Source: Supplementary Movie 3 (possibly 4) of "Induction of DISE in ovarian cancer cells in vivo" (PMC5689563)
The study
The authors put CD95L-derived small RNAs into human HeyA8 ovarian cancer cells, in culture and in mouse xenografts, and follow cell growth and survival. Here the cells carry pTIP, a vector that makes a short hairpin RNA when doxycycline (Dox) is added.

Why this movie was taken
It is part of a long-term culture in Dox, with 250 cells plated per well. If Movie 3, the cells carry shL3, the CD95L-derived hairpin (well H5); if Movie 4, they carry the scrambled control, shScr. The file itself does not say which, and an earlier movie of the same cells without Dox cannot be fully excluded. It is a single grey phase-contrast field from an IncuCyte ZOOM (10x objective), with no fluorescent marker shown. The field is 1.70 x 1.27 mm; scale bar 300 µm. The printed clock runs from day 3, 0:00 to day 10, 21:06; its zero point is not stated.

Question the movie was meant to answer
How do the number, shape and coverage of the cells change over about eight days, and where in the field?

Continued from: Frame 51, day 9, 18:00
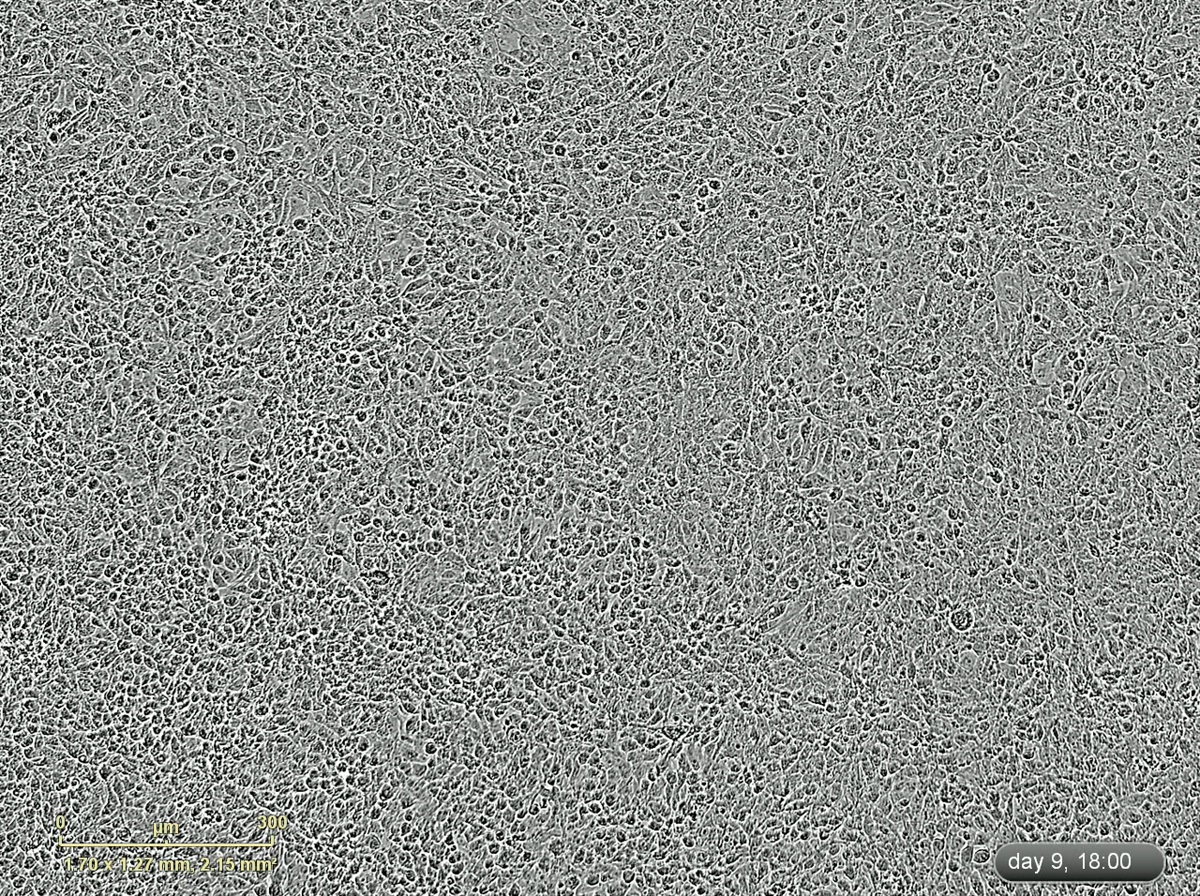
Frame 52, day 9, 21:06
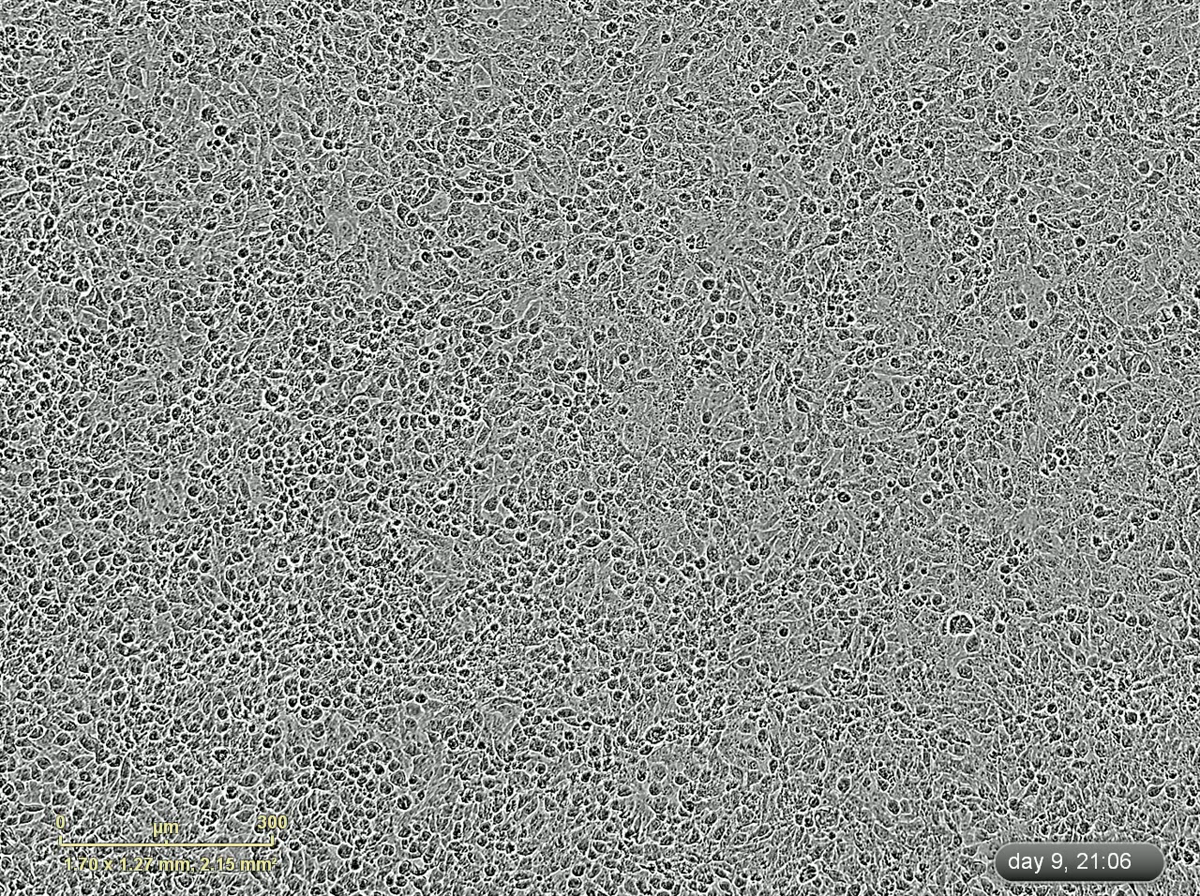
The cells across the sheet round up together within three hours: cells with short, round or polygonal, separate outlines become more than twice as numerous, most clearly at lower left and centre-left, where long spindles and stretched borders are now fewer. The long outlines had already been shortening over the previous six hours, so this is a fast step in a longer change. Division alone could not do this so fast, so retraction of crowded cells is more likely; a shift of focus could sharpen outlines and exaggerate it.

The refractile clusters at centre-left have lost their brightness, leaving ordinary small round cells at their sites. Loose cells or debris may have washed away or resettled, with no bare hole left behind. Several sharp-edged patches have filled, while a pale patch at upper left now shows a nucleus-like body, consistent with a thin giant cell.

The large round cell at lower right stays in place but becomes a bright-edged dome, perhaps lifting or dying. The sheet remains confluent, so rounding here is not evidence of population-wide death.

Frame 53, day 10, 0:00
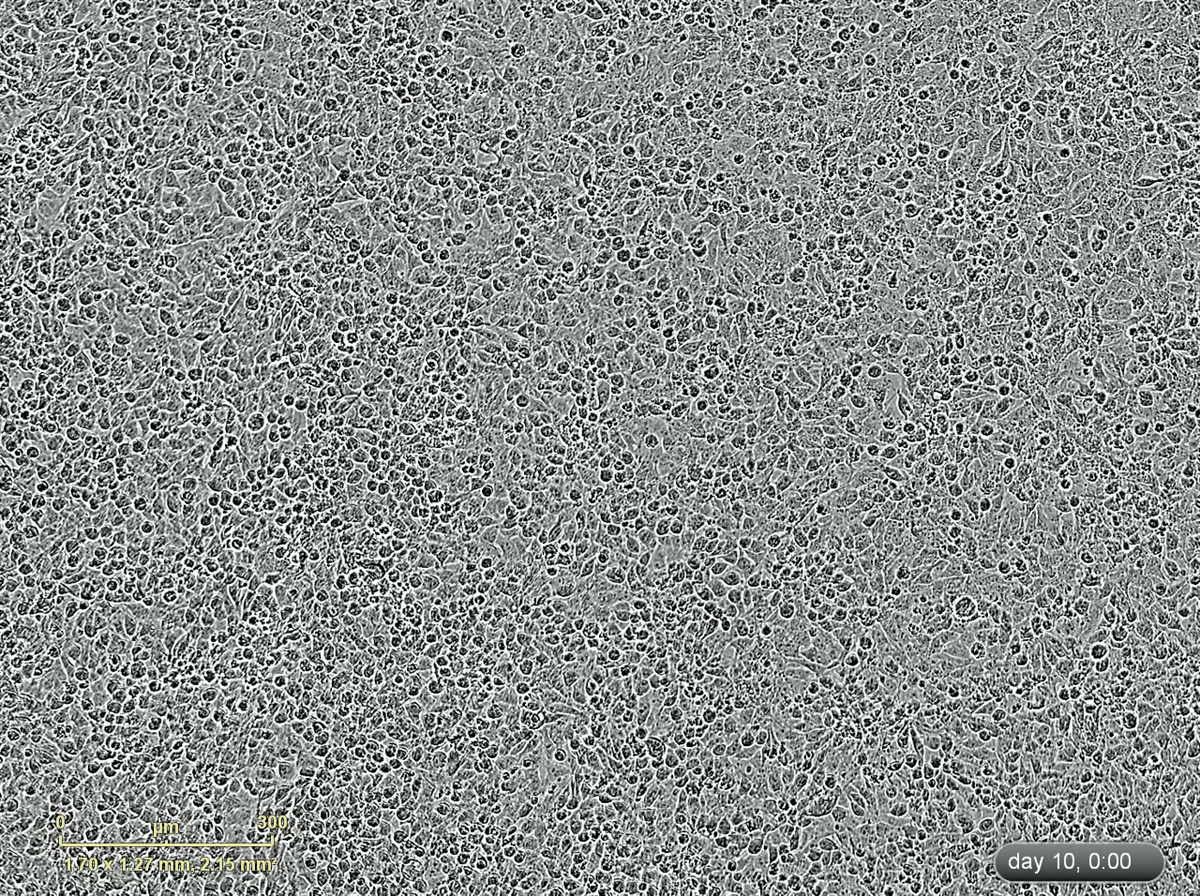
The cells round up further rather than re-spreading: separate, dark round cells become about half again as numerous as at 21:06, in every part of the field, so the rounding is still progressing.

Small round cells become more evident through the centre and lower centre, with flatter, elongated cells and smooth, sharp-edged patches between them. Some rounded cells probably sit on a spread layer, as expected when division outruns available surface, but focus could also bring out an upper layer. In related HeyA8 cells grown without Dox, the same round cells accumulate once the sheet is this crowded, so crowding explains them without hairpin toxicity. Small bright beads among them could be debris or blebs from scattered deaths.

A large round cell at lower right, probably the earlier dome, loses its bright rim and shows a granular interior within an intact outline. That favours a settled, living cell over one lifting off. No broad clearing appears.

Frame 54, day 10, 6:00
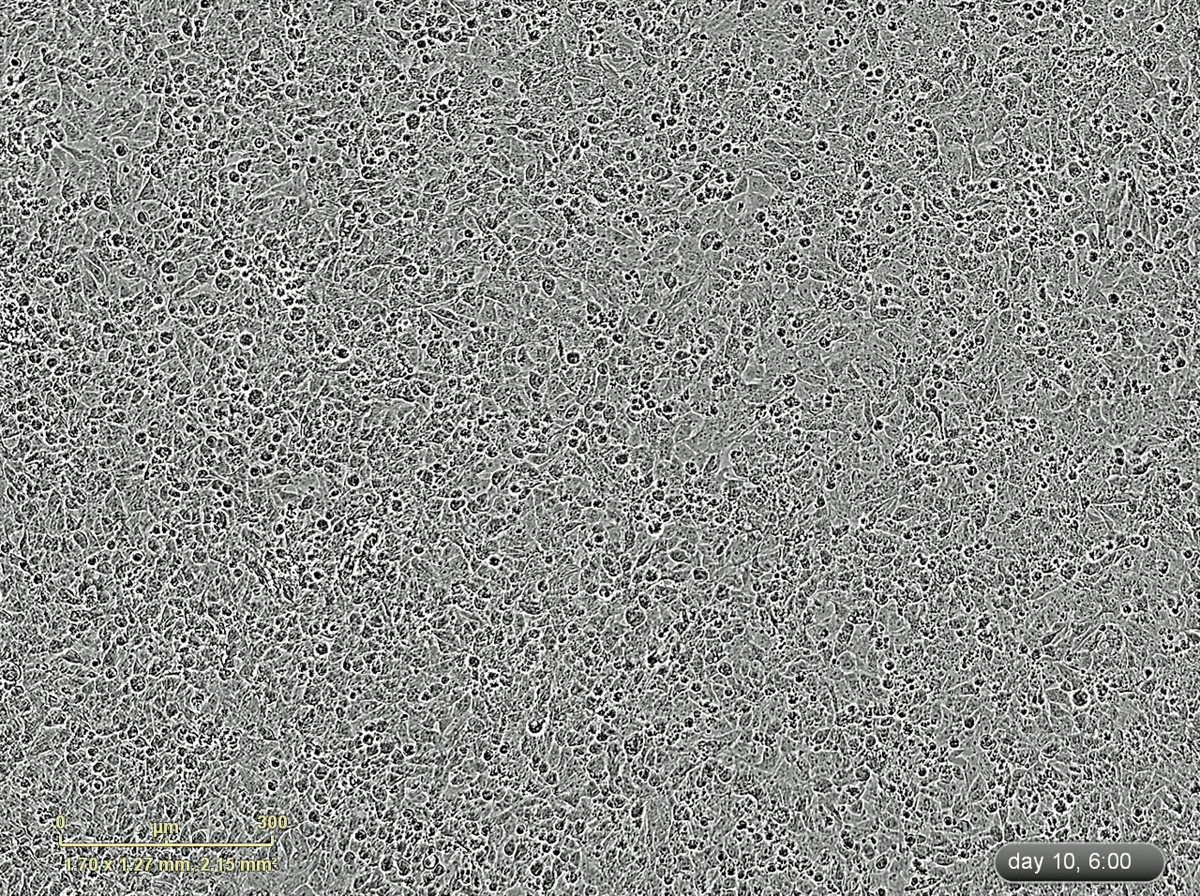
The sheet partly recovers from its rounding: across the left and lower half, many small, separate round cells give way to flatter, closely joined cells in a continuous granular texture, and separate round cells become about a third fewer overall. Their loss within six hours, with no matching bare areas, favours re-spreading or settling back into the layer over mass death. A change of focus could still account for part of this.

Recovery is uneven. Toward the upper right, round cells stay as numerous as before. Beads above the centre-left have become a brightly refractile cluster roughly 90 µm across, and similar patches stand out at the left edge and lower centre-left, where some cells form wavy, bright-edged bands. Toward the lower right, many small beads of about 5 µm now lie between the cells, which fits debris from scattered deaths. Cells in the heaps are probably loosening, or dying, perhaps as crowding exhausts space and nutrients. Scattered larger round cells persist; none can be securely called mitotic. The large round cell at lower right is no longer recognisable at its site. Confluence holds, without broad clearing.

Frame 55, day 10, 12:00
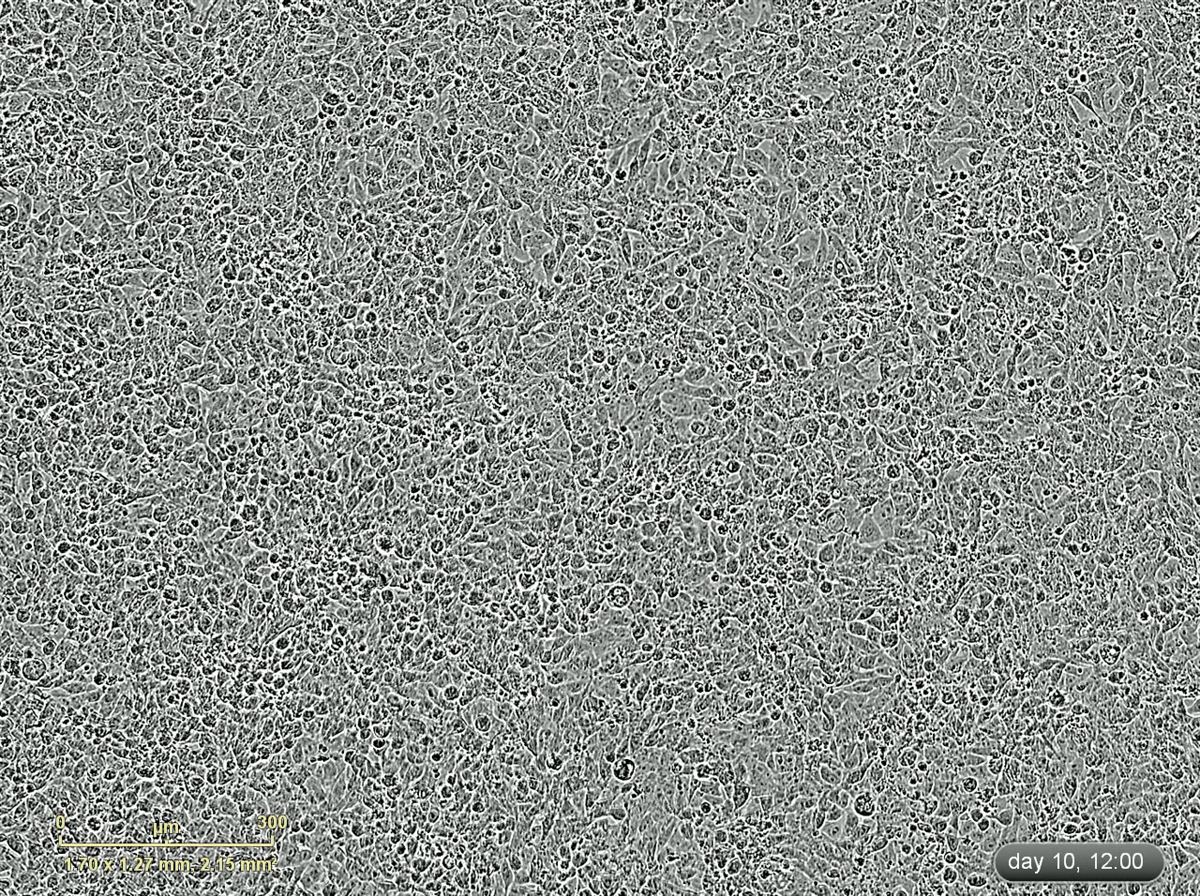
The sheet keeps settling after its rounding, but only modestly: separate round cells fall by roughly a sixth, mainly toward the upper left and upper right, where closely joined small polygonal cells replace them. No bare ground appears where they stood, so most have probably re-spread or been taken back into the layer, although some could have detached from on top of it and focus may contribute. This extends the recovery seen at 6:00 and argues further against the rounding having been mass death.

The refractile cluster above the centre-left dulls into a broader granular patch at nearly the same site. Heaped cells may be settling, but fine granules among them could be debris, so local death remains possible. A smaller bright group now stands out nearer the left edge.

Several large round cells, roughly 30 to 40 µm across with granular or vacuolated interiors, become conspicuous at the left edge, lower centre and lower right. They may be giant cells rounding under stress or for mitosis. Smooth, sharp-edged patches persist toward the right, without broad clearing.

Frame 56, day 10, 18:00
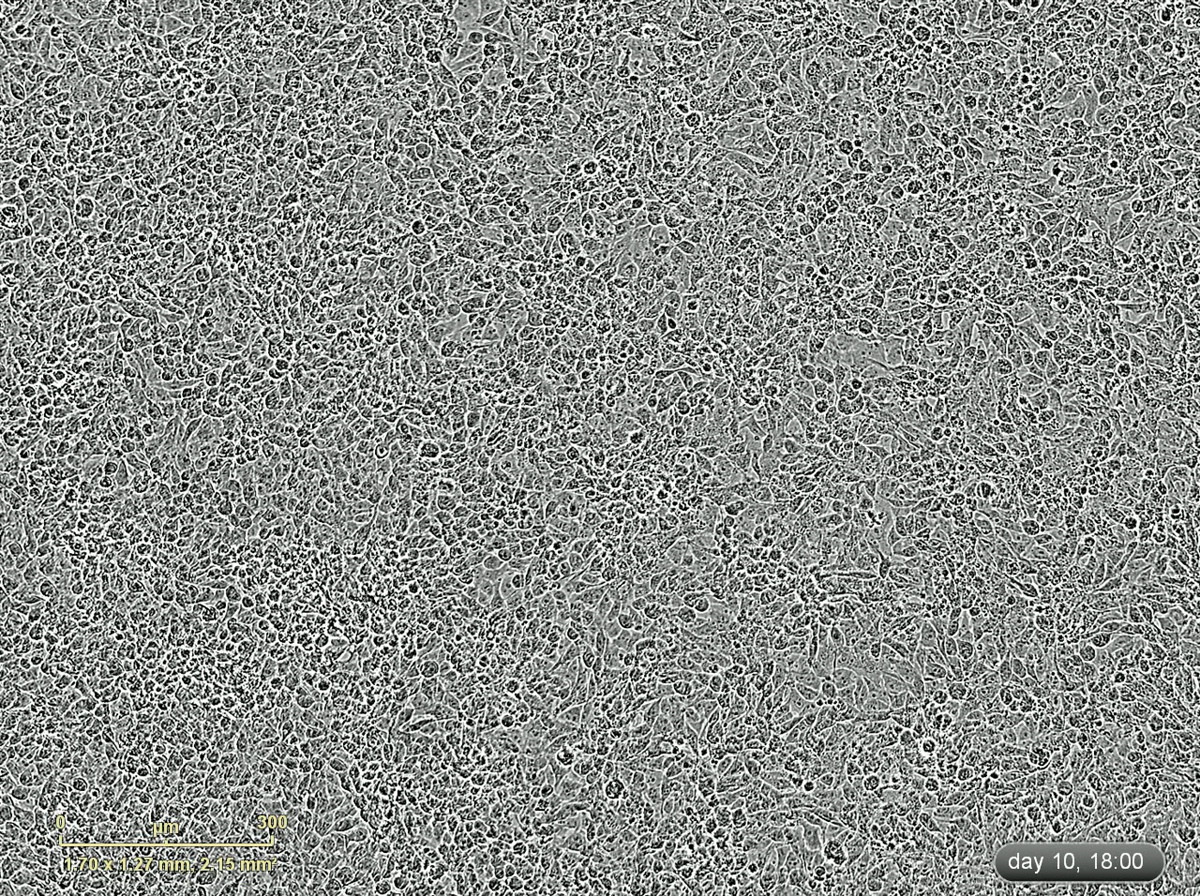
The sheet stays confluent but sorts further into heaped and flat areas. At lower left, the granular cluster seen at 12:00 has widened from roughly 120 to 160 µm at nearly the same site, and a second crowded zone of small round bodies has become evident below it. Cells are probably piling up where division has outrun space, though the finest beads could be blebs or debris from cells dying in the heaps. Just above, many dark round cells have given way to flat, outlined polygonal ones, so re-spreading after the retraction continues there, unless focus has shifted.

Smooth, sharp-edged patches open near the centre and toward the right, as neighbours retract or thin cells spread.

The large round cells at the left edge and lower centre are no longer recognisable at their sites, while others stand out elsewhere. They may have divided, re-spread or detached; no division is resolved. Without broad clearing, population-wide hairpin toxicity remains unsupported, but heaping could hide modest death.

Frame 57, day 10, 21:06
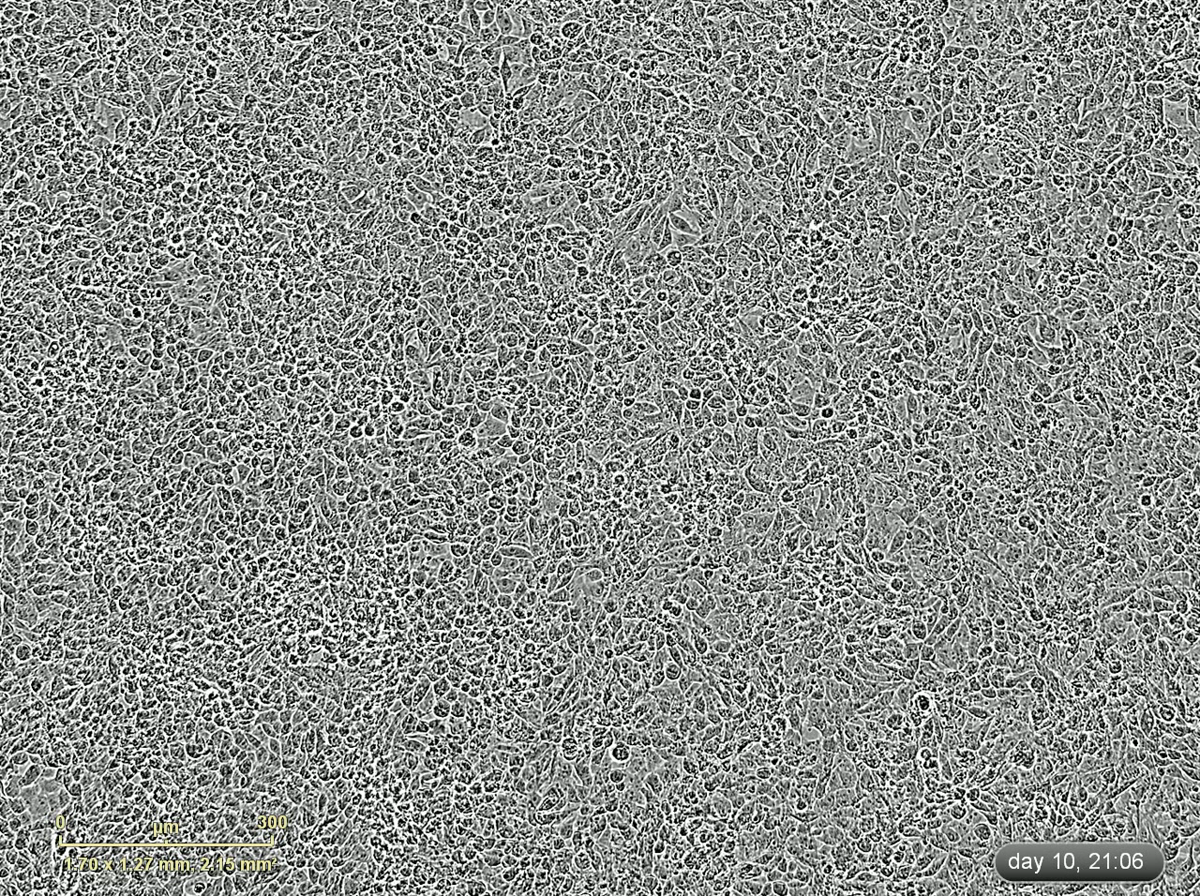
The sheet stays confluent to the end and changes little in these three hours. Separate round cells do not return: they are about as few as at 18:00, or slightly fewer, so the settling after the day 10, 0:00 peak holds. Local outlines still shift in the centre-left, where small polygonal cells look more distinct, as crowding or focus could cause. A touching pair of dark round cells there fits recent division, though the division itself is not seen. At lower left, the heaped zone becomes brighter and more granular, consistent with cells piling up and loosening, and perhaps some dying.

The smooth patch left of centre fills while others appear nearby, so these remain shifting local gaps or thin cells.

Over eight days, roughly 110 cells became a crowded, partly heaped sheet with scattered deaths. That is the course of cells carrying a harmless hairpin, and it matches shScr, the identity left by the companion movies: the shL3 cells filmed in Dox stopped expanding, became giant and died, apart from resistant cells invading one well from its edge.

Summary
HeyA8 cells attach, crawl and divide. Dox should make them produce a hairpin that RNA-interference machinery turns into a silencing guide; the movie shows growth and shape, not silencing. About 110 sparse, spindle or star-shaped cells at day 3, 0:00 became roughly 300 by day 4, 12:00 and perhaps 700 to 900 by day 6, 0:00, a doubling time of about a day. Cells flattened sharply between day 5, 12:00 and 21:00, and almost all bare ground had closed by day 6, 18:00. Cells then became smaller and more polygonal as neighbours crowded them. Round cells with metaphase-like bars, seen until day 8, 21:00, suggest that division continued after confluence. From late day 7, small cells packed and probably heaped, most at lower left, while thin cells or local gaps formed shifting smooth patches. Many cells rounded together between day 9, 18:00 and day 10, 0:00, then settled back gradually through day 10, 21:06. Deaths looked scattered, and the sheet remained confluent to the end.

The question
The movie answers this well for coverage and shape, and partly for number. Cells covered about a quarter of the field at day 3, 0:00, over half at day 4, 12:00 and about 95% at day 6, 0:00, and stayed confluent after that. The upper left and centre filled early and the lower right last; later crowding was strongest at lower left and centre-left. Number is clear only as a large rise, because overlap prevents late counts and could hide modest death. Dox-induced shL3 kills HeyA8 cells [PMC5655136], and in the companion shL3 movies in Dox the cells become giant, stop expanding and die, except for resistant cells entering one field from the right. This well shows neither, and the companion movies fit the other legends, so it is very probably Movie 4, shScr. That identity rests on elimination and behaviour, not on a marker.

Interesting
1. Many cells round together from day 9, 18:00 to day 10, 0:00, roughly quadrupling the separate round cells, and then settle over the next 21 hours. Crowding, nutrient depletion or a medium change could cause this; similar rounding builds up in crowded HeyA8 cells filmed without Dox, so the hairpin need not be involved. I am moderately confident, because focus may contribute. Logged feeding and focus stacks with an actin reporter would test it.

2. A few giant, flat cells, some over 200 µm, lie among normal-sized ones at day 3, 0:00 and later pass for gaps in the sheet. They may be polyploid after failed division or fusion. Their presence in a well without toxic silencing means that giant cells alone do not show the CD95L-hairpin effect. A nuclear reporter with lineage tracking, plus DNA content, would test their origin.

3. Cells keep packing after confluence and apparently pile up beside smooth patches. This could reflect weak contact inhibition with uneven adhesion. I am fairly confident of the packing, less of true layering. Confocal sections with membrane, EdU and caspase labels would separate layering, division and death.

